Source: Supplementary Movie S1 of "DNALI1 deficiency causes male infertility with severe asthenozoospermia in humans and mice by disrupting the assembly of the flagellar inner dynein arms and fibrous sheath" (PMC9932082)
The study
The authors study DNALI1, a light intermediate chain of the inner dynein arms, motor complexes of the sperm flagellum. Starting from a gene variant found in a man from a group of infertile patients with poor sperm motility, they made Dnali1 knockout mice with CRISPR/Cas9 and compared them with wild-type littermates or controls.

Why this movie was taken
It is the wild-type (Dnali1+/+) half of a pair; Movie S2 shows Dnali1-/- sperm. Sperm were released from the distal cauda epididymis of 8-10-week-old males into human tubal fluid medium with 10% FBS at 37 °C, diluted, and recorded on a Hamilton Thorne computer-assisted sperm analysis (CASA) system. Single panel, greyscale, no fluorescent marker. The coloured dots, lines and blue rectangle are software overlay, not stain; the paper does not explain the colours. 30 frames; frame interval and scale are not given.

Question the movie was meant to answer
How do sperm from wild-type mice behave in medium, as a reference for sperm from knockout mice?

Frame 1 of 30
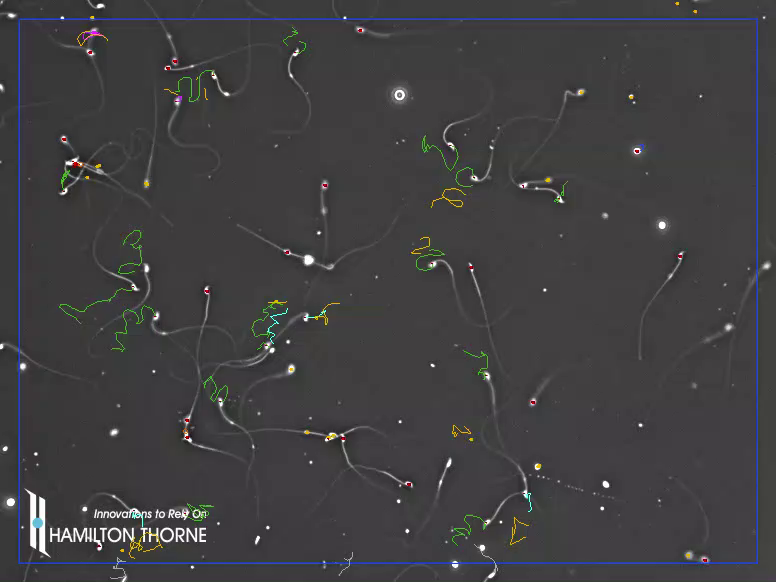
These are wild-type mouse sperm, each with a small head holding the nucleus and acrosome, a mitochondria-rich midpiece, and a long flagellum built around a 9+2 axoneme. From other work, dynein arms on the outer doublets use ATP to slide neighbouring microtubules, and switching activity between opposite sides turns sliding into travelling bends. Outer arms mainly supply power and beat frequency, while inner arms, where DNALI1 belongs, help shape the bend. Sperm are stored nearly quiescent in the cauda; bicarbonate and calcium in the medium raise cAMP and start vigorous beating. This movie sets the reference for sperm lacking DNALI1.

The population already looks mixed. Many flagella are caught in C- or S-shaped curves, as expected of a beating axoneme, and the software's tracks from their heads are looping or zigzag, consistent with the head swinging as the tail bends from side to side. Other cells have nearly straight tails and only a spot on the head; they are probably immotile or weakly motile, which is common even in healthy preparations. A few sperm are tangled head to head, which could restrain them. One still cannot show beating directly; the tracks only imply it until later frames show flagella changing shape.

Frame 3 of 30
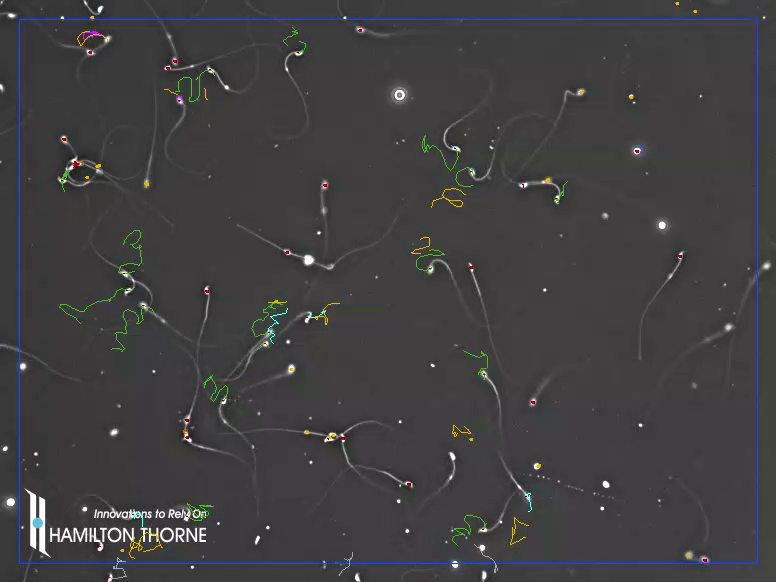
The motile sperm are beating: their flagella change shape from frame to frame, which confirms what the tracks only implied. In one sperm near the upper tangle, the main bend moves down the tail, away from the head, over three frames. This fits dynein-driven sliding that switches on progressively along the axoneme. In a trio of neighbouring sperm at left, one hooked proximal flagellum straightens and its head swings sideways, while another head sweeps about a head-length or more. The heads probably swing in reaction to the tail's side force.

In the clumped sperm, tails keep reshaping their loops while the heads barely advance, so tethering rather than loss of dynein activity limits them. Sperm with straight tails hold both position and shape, consistent with immotile cells.

The heads move along tracks that are already complete, so each track shows a cell's path over the whole recording, not its past.

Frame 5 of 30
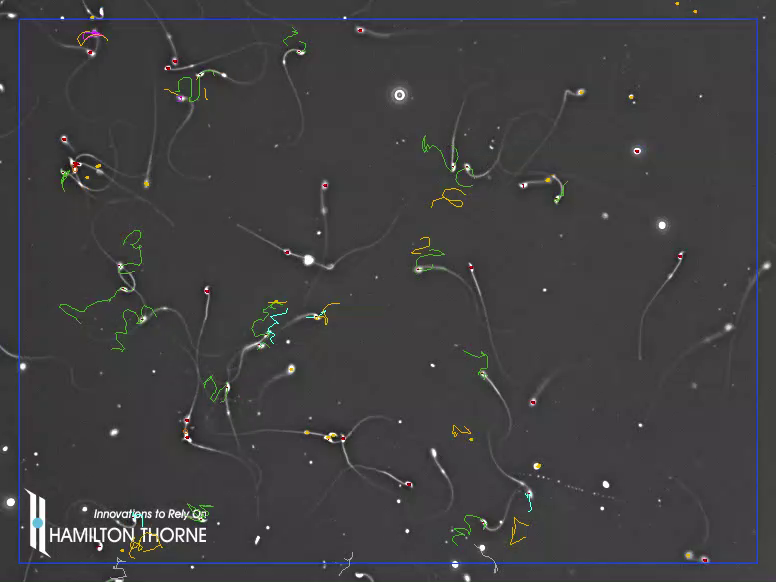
The motile sperm are passing through different phases of the beat, so each axoneme is probably cycling on its own clock rather than being driven by fluid flow. In the central sperm with a hooked proximal tail, the hook opens while the head swings outward. Near the upper right, another flagellum changes from a deep C to almost straight beside its head, which shifts by about a head-length or more. The lowest of the left trio does the reverse, forming a new arch just behind its head. In a free sperm at lower centre, the bend forms near the head, then moves down the tail as the proximal part straightens, again fitting base-to-tip switching of dynein activity.

Two sperm lying side by side bend their tails almost together. Hydrodynamic coupling or sticking could explain this; these frames cannot separate them.

The straight-tailed sperm remain still, arguing against drift. Net progress cannot yet be judged, because most head movement here is part of the swing.

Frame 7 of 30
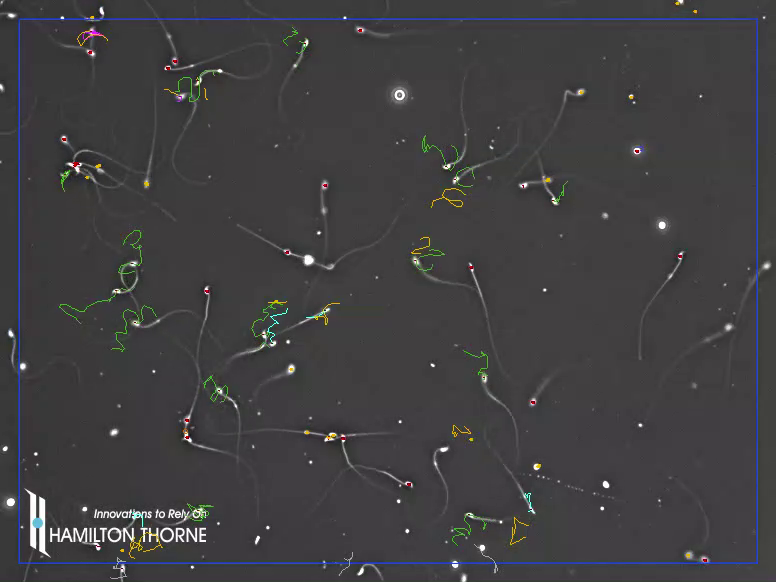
Several sperm now reverse their bend within two frames, the side-to-side switch that a beating axoneme needs. In the lowest sperm of the left trio, the arch that had formed behind its head moves down the tail while an opposite curve appears in the midpiece region. At upper right, the uppermost sperm goes from an almost straight tail to a curve opposite to its earlier C. Dynein activity is probably shifting to the opposite set of doublets at the base while the earlier bend still travels toward the tip. A roll of the cell about its long axis could also flip a bend seen in projection; in other work, many free mouse sperm roll in step with the beat (PMC4354980). The hooked central sperm only unfolds, from bowed to straight. The sperm near the top edge opens its tight hook until its proximal tail is almost straight, and its head swings outward.

The paired sperm straighten their closely apposed tails together, so they remain coupled, though the cause is still unclear. In the lower central clump, one free tail goes from arched to nearly straight while the attached heads stay put, again showing bending without progress. Without a frame interval, these reversals cannot be turned into a beat frequency.

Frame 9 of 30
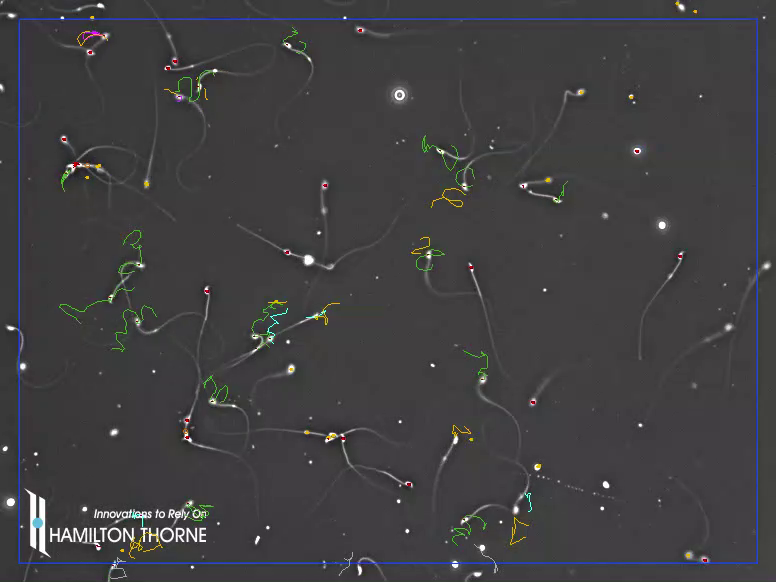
The motile sperm continue to alternate bends, and one shows how quickly the base of the axoneme can switch. In the free sperm at lower centre, the hook behind the head tightens over one frame, then opens almost completely in the next as the head swings round. Probably, dyneins on one side build the bend and opposing sliding, helped by elastic recoil, releases it. That swing takes only one frame, so faster intermediate shapes are missed.

In the lower central clump, the free tail arches again and its crest moves away from the stationary heads. The tether limits progress but still permits a travelling bend.

In the central pair, the heads have parted and one proximal tail now curls away while their more distal tails stay close. This weakens the idea that they are rigidly stuck at the heads, but distal adhesion or hydrodynamic coupling remains possible. At upper right, two neighbours' heads swing in opposite directions, further evidence against a shared flow.

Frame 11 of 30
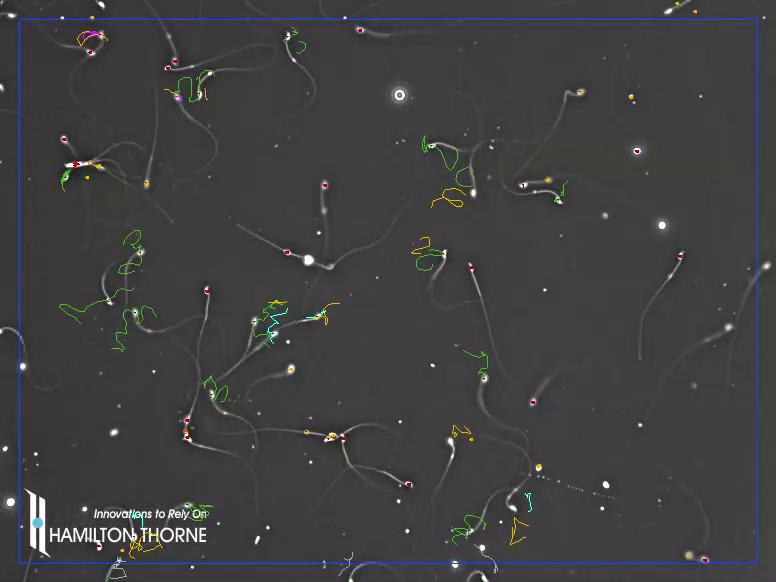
Several flagella are in the same part of the stroke over this interval: the bend leaves the base, the proximal tail straightens, and the head swings in response. The sperm near the top edge and the right-hand neighbour at upper right open the curve behind their heads, and the lowest of the left trio begins to. The next sperm down from the upper-right group adds an opposite curve near its base while its older bend sits farther along the tail, so dynein activity has probably switched sides at the base before the earlier wave has finished.

The central pair now beat differently. One sperm's curled proximal tail unfolds into one arm of a Y while its neighbour barely changes shape and the distal tails stay together. This weakens tight phase-locking and favours contact farther down the tails, though overlap in projection is possible.

The free sperm at lower centre starts a new bend behind its head with almost no head movement, and the tethered clump's free tail passes its bend tailward while the attached heads stay put, so active bending need not give immediate progress. Straight-tailed cells remain still.

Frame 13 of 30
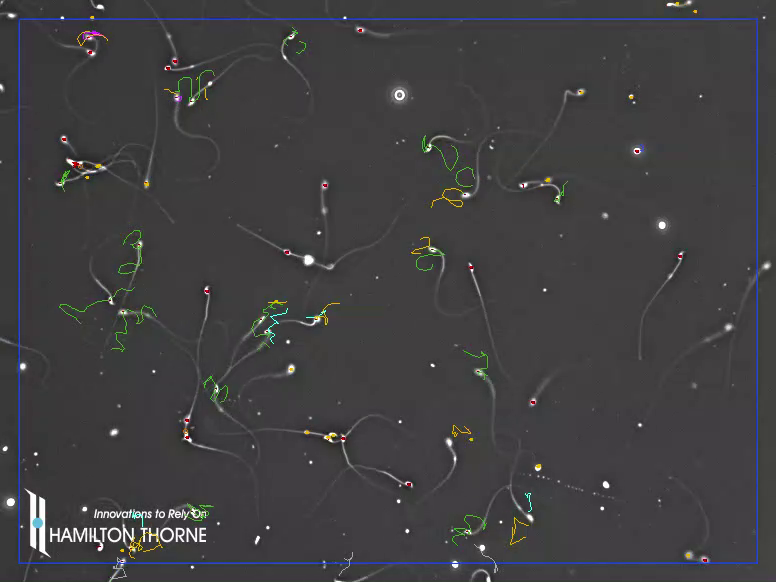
Several axonemes are now switching sides at the base, so the proximal tail takes on a new curvature while the previous bend persists farther toward the tip. This is clearest in the next sperm down from the upper-right group, whose tail reverses its curve just behind the head, and in the free sperm right of centre below it, which passes through a nearly straight proximal tail before the new arch appears. Below the upper-left tangle's neighbouring clump of tails, motile sperm show both phases: one straightens its hook while its neighbour gains a basal curve and becomes S-shaped. Probably dynein activity has moved to the opposing doublets.

The two sperm at upper right, whose heads earlier swung in opposite directions, now both tighten behind the head, so their phase relation is not fixed. The central pair's heads draw together again and their tails bow slightly apart, which argues against permanent rigid bonding along the visible tail. In the left tangle, one sperm levers its head and proximal tail away from the bundle but does not escape.

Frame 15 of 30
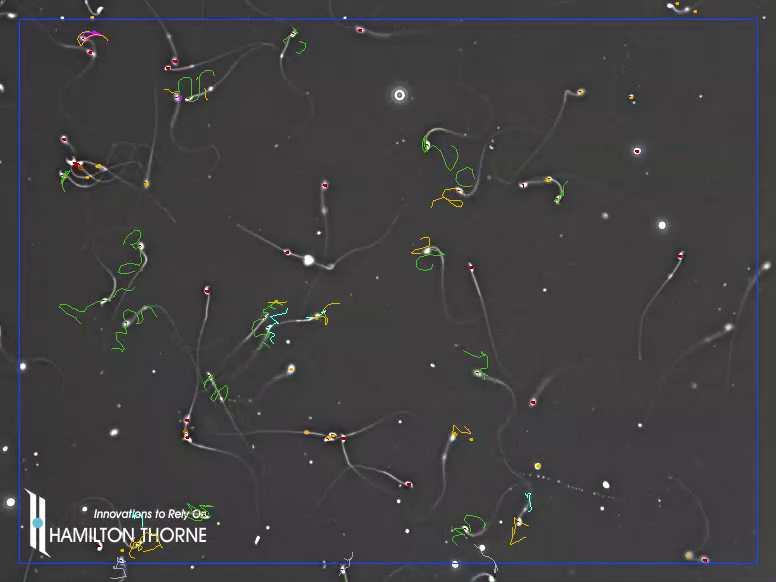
The flagella are now carrying bends out along most of their length, so the wave begun at the base is actively sustained along the axoneme. In the free sperm right of centre, the tail's gentle curve becomes a sharper bend well behind the head, with an opposite curve beyond it, while the head hardly moves. In the tethered clump, the free tail's arch flattens as its crest moves tipward, leaving the tail almost straight. Passive whipping from the base would probably fade along the tail, so local dynein activity is the better explanation.

The free sperm at lower centre loses its C-shaped curve as its head swings across. In the left trio, the middle sperm reverses its proximal curvature and the lowest rebuilds an arch behind its head. Both fit repeated switching between opposing doublets. The hooked central sperm straightens again, whereas the straight-tailed cells remain still.

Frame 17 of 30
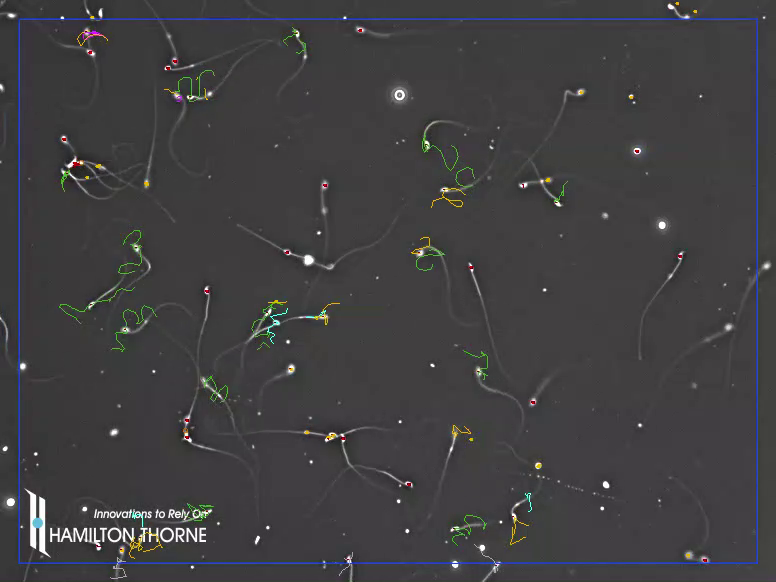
The beating axonemes are reversing their bends in full, and in one cell this brings forward progress. The sperm near the top edge goes from a proximal tail bowed to one side, through nearly straight, to its near mirror image in two frames while its head shifts only slightly. Dynein activity has probably passed from one set of doublets to the opposing set.

In the left trio, the middle sperm straightens its curved proximal tail while its head moves by about a head-length, leading the tail. Its track is elongated rather than looping, so this cell probably does make net progress. The lowest one passes its arch tailward while an opposite curve forms behind the head, and the upper one's bend also moves away from the head.

At upper right, two sperm open their hooks, one with a marked head swing. The left tangle's tails reshape their loops while the clustered heads stay in place.

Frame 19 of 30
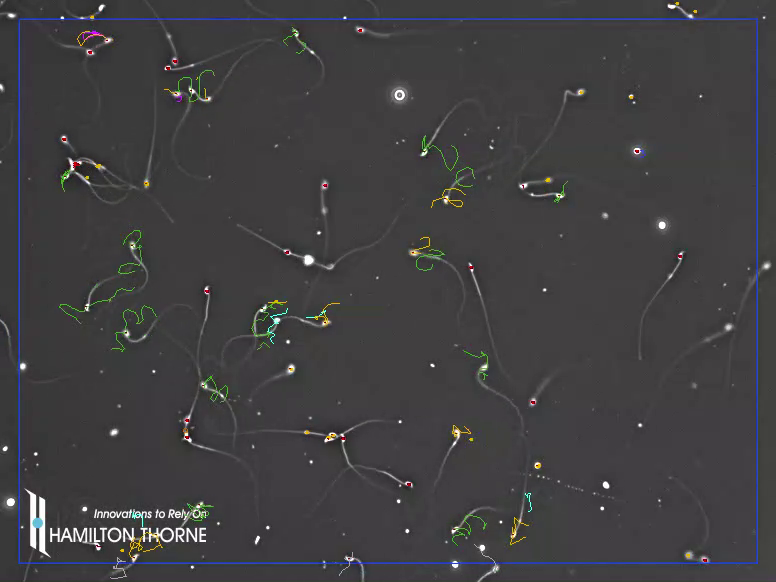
The beating cells move on to the next part of the stroke, and the middle sperm of the left trio shows how this becomes progress. Its nearly straight proximal tail bows into a broad arch while its head edges farther forward along the elongated track. The axoneme has probably engaged one set of doublets near the base, and the new bend should push sideways and backward on the fluid. This strengthens the case for net progress, though the step is small. The upper trio member's sharp bend softens and shifts tailward, while the lowest deepens its arch with little advance.

The uppermost of the upper-right group opens its hook as the bend travels distally, and the sperm near the top edge likewise straightens its proximal tail as its bend moves tailward. The hooked central sperm does the reverse, forming a new bend at the base while an opposite curve lies farther along. The sperm near the bottom right straightens a curved proximal tail, and its head moves by about two head-lengths. The central pair go from nearly straight to curved tails, one forming a C and the other an S. Straight-tailed cells remain still.

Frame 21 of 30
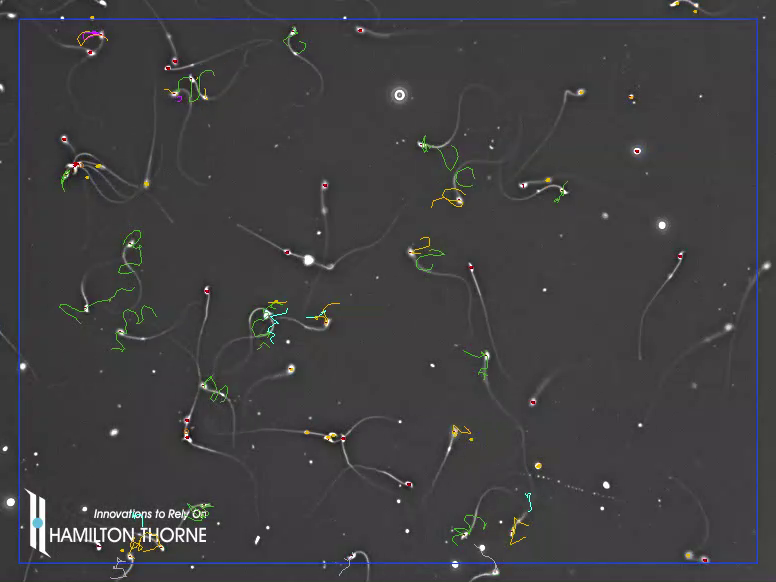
The upper-right sperm are starting new bends at the base while earlier bends persist farther down the tail. The uppermost goes from a nearly straight proximal tail to an S, and the third gains a basal curve opposite to its older one, probably as dynein activity shifts to the opposing doublets. Between them, the second sperm deepens its proximal arch and its head swings sideways.

Other cells are in the release phase. The lowest of the left trio opens its hook, leaving a much straighter proximal tail and shifting its head by about half a head-length. The free sperm right of centre does the same, with its head moving forward away from the tail, so straightening can contribute to thrust as well as to swing.

The trio's middle sperm passes its arch farther down the tail with no head advance, suggesting that its progress comes in steps within each beat. The central pair bend in opposite directions, so their curved proximal tails enclose a ring and their heads meet. In the tethered clump, the free tail rebuilds its arch while the heads stay put: that axoneme remains active despite being restrained.

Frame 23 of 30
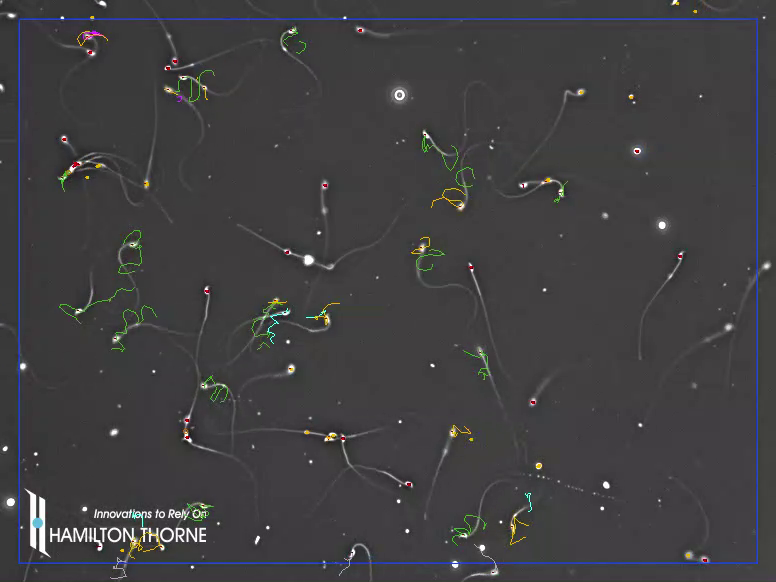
Stored bends are being released in some axonemes while others build new ones, and the trio's middle sperm starts another forward step. Its proximal tail passes through nearly straight to the opposite curve, while its head edges forward by less than a head-length, supporting the idea that advance comes in steps within each beat. The lowest of the trio reverses from a shallow curve to an opposite arch behind its head, probably as basal dynein activity changes sides.

In the central pair, one C-shaped proximal tail unfolds and the heads draw apart, leaving the visible tails crossing and straighter. The two can therefore change shape separately, which further weakens rigid attachment, although contact where they overlap remains possible.

At upper right, the top sperm's bend moves away from its head and the second's proximal tail straightens, while the third deepens its arch as its head swings. The tethered clump's free tail flattens again with no advance, repeating its cycle. Straight-tailed cells remain still.

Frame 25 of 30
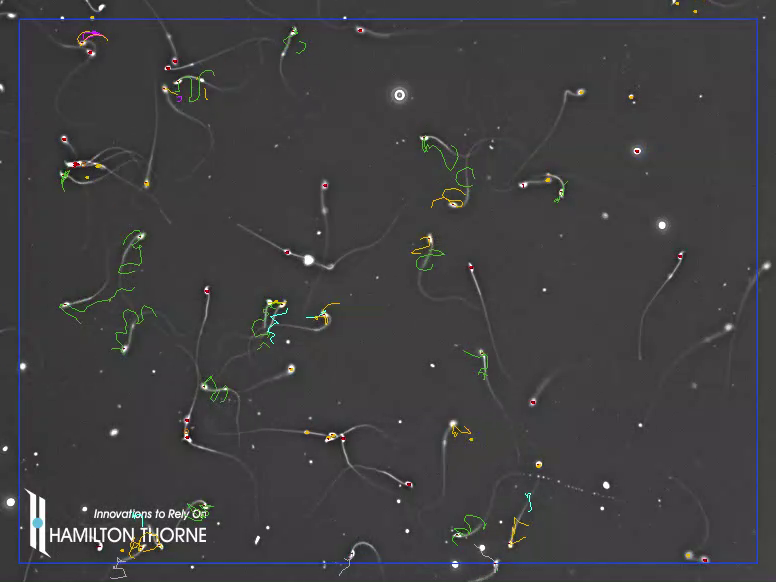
All three sperm of the left trio now release their proximal bends, but the release gives different results. The middle sperm's proximal tail stays fairly straight as its bend shifts tailward, and its head advances again in the same direction, so the push probably comes from the bend travelling toward the tip. In the upper sperm the hook opens and the head moves outward, while in the lowest the arch unfolds and the head swings to the opposite side. Their axonemes have only happened to align here, since they were out of phase before.

In the left tangle, the clustered heads pivot together and one sperm's proximal tail bows away from the bundle, so active tails can turn the clump without freeing themselves.

At upper right, the top two sperm deepen their proximal bends while the third straightens. The tethered clump's free tail rebuilds its arch. The central pair's heads line up again with their proximal tails nearly parallel, which keeps intermittent contact or hydrodynamic coupling possible. Straight-tailed cells remain still.

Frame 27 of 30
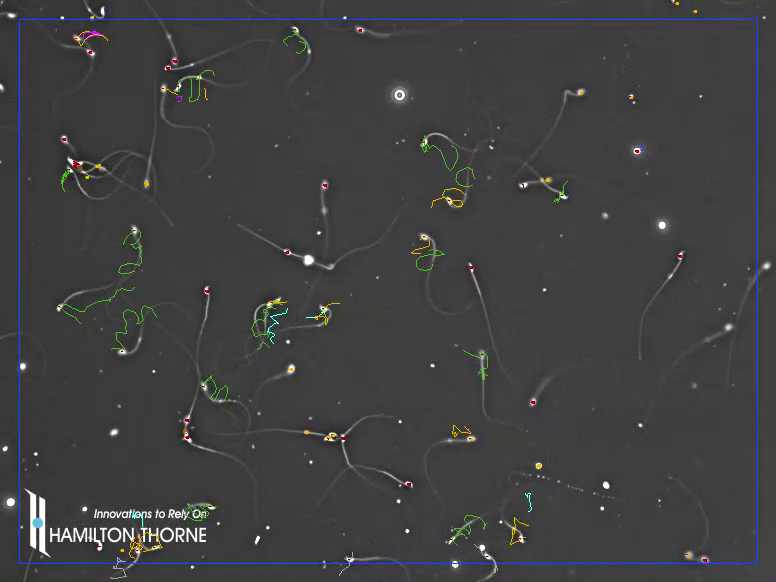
A new basal bend now swings one free sperm's head through a wide angle. At lower centre, a nearly straight tail first bends just behind the head; then the bend moves tailward as the region behind the head straightens, leaving the head turned by roughly a right angle. The basal dyneins have probably bent the proximal axoneme before the sliding activity spread toward the tip. Whether the cell has changed heading is not clear, because the same sperm hooked this far earlier and straightened again within a frame.

Near the top edge, another sperm flips its proximal curve to the opposite side with little head movement. The lowest of the left trio rebuilds an arch, while the middle one edges only slightly farther forward. The hooked sperm beyond the upper-right group unfolds into an almost straight tail.

In the central pair, one proximal tail bows outward while the other stays straighter and their heads nearly touch. Separate control is clear, though contact remains possible. Straight-tailed cells still do not beat.

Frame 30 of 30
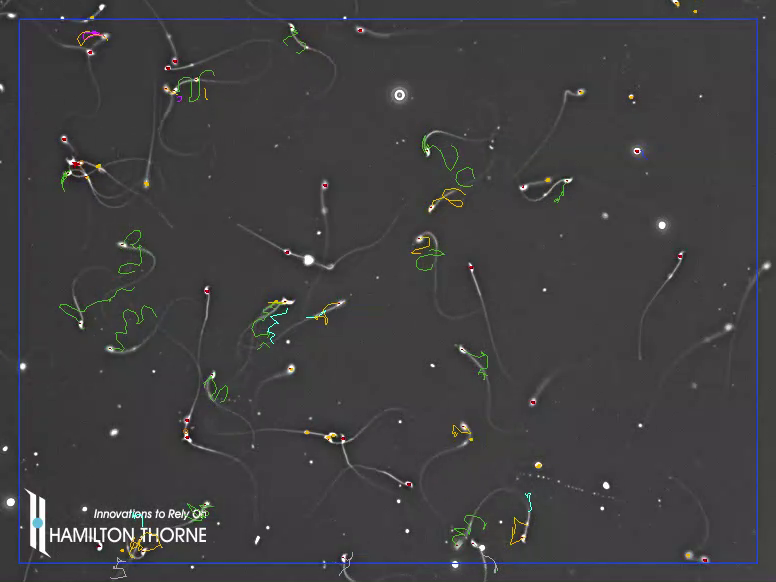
The trio's middle sperm now swings its head off its line of travel instead of advancing straight. Its almost straight proximal tail bends, and its head moves about three head-lengths aside as the bend moves down the tail, probably because basal dynein activity has changed sides. Whether this is a lasting turn cannot be told before the record ends. The upper trio member also turns its head as its arch grows and moves tailward, while the lowest opens its hook and edges forward. The lower central sperm curls its head back again, so its right-angle swing was probably part of the beat.

The central pair and the hooked sperm beside them straighten their proximal tails, and their heads move outward. The pair's heads now lie about four to five head-lengths beyond where they began, so the two have advanced together despite bending separately.

Wild-type motile sperm therefore sustain travelling, reversing bends throughout, though many gain little distance in this short record and clumped cells remain tethered. This is the reference for the knockout: whether bends form, travel and yield progress. The movie alone cannot show what DNALI1 contributes. Straight-tailed cells never beat visibly, so immotility here does not require loss of DNALI1.

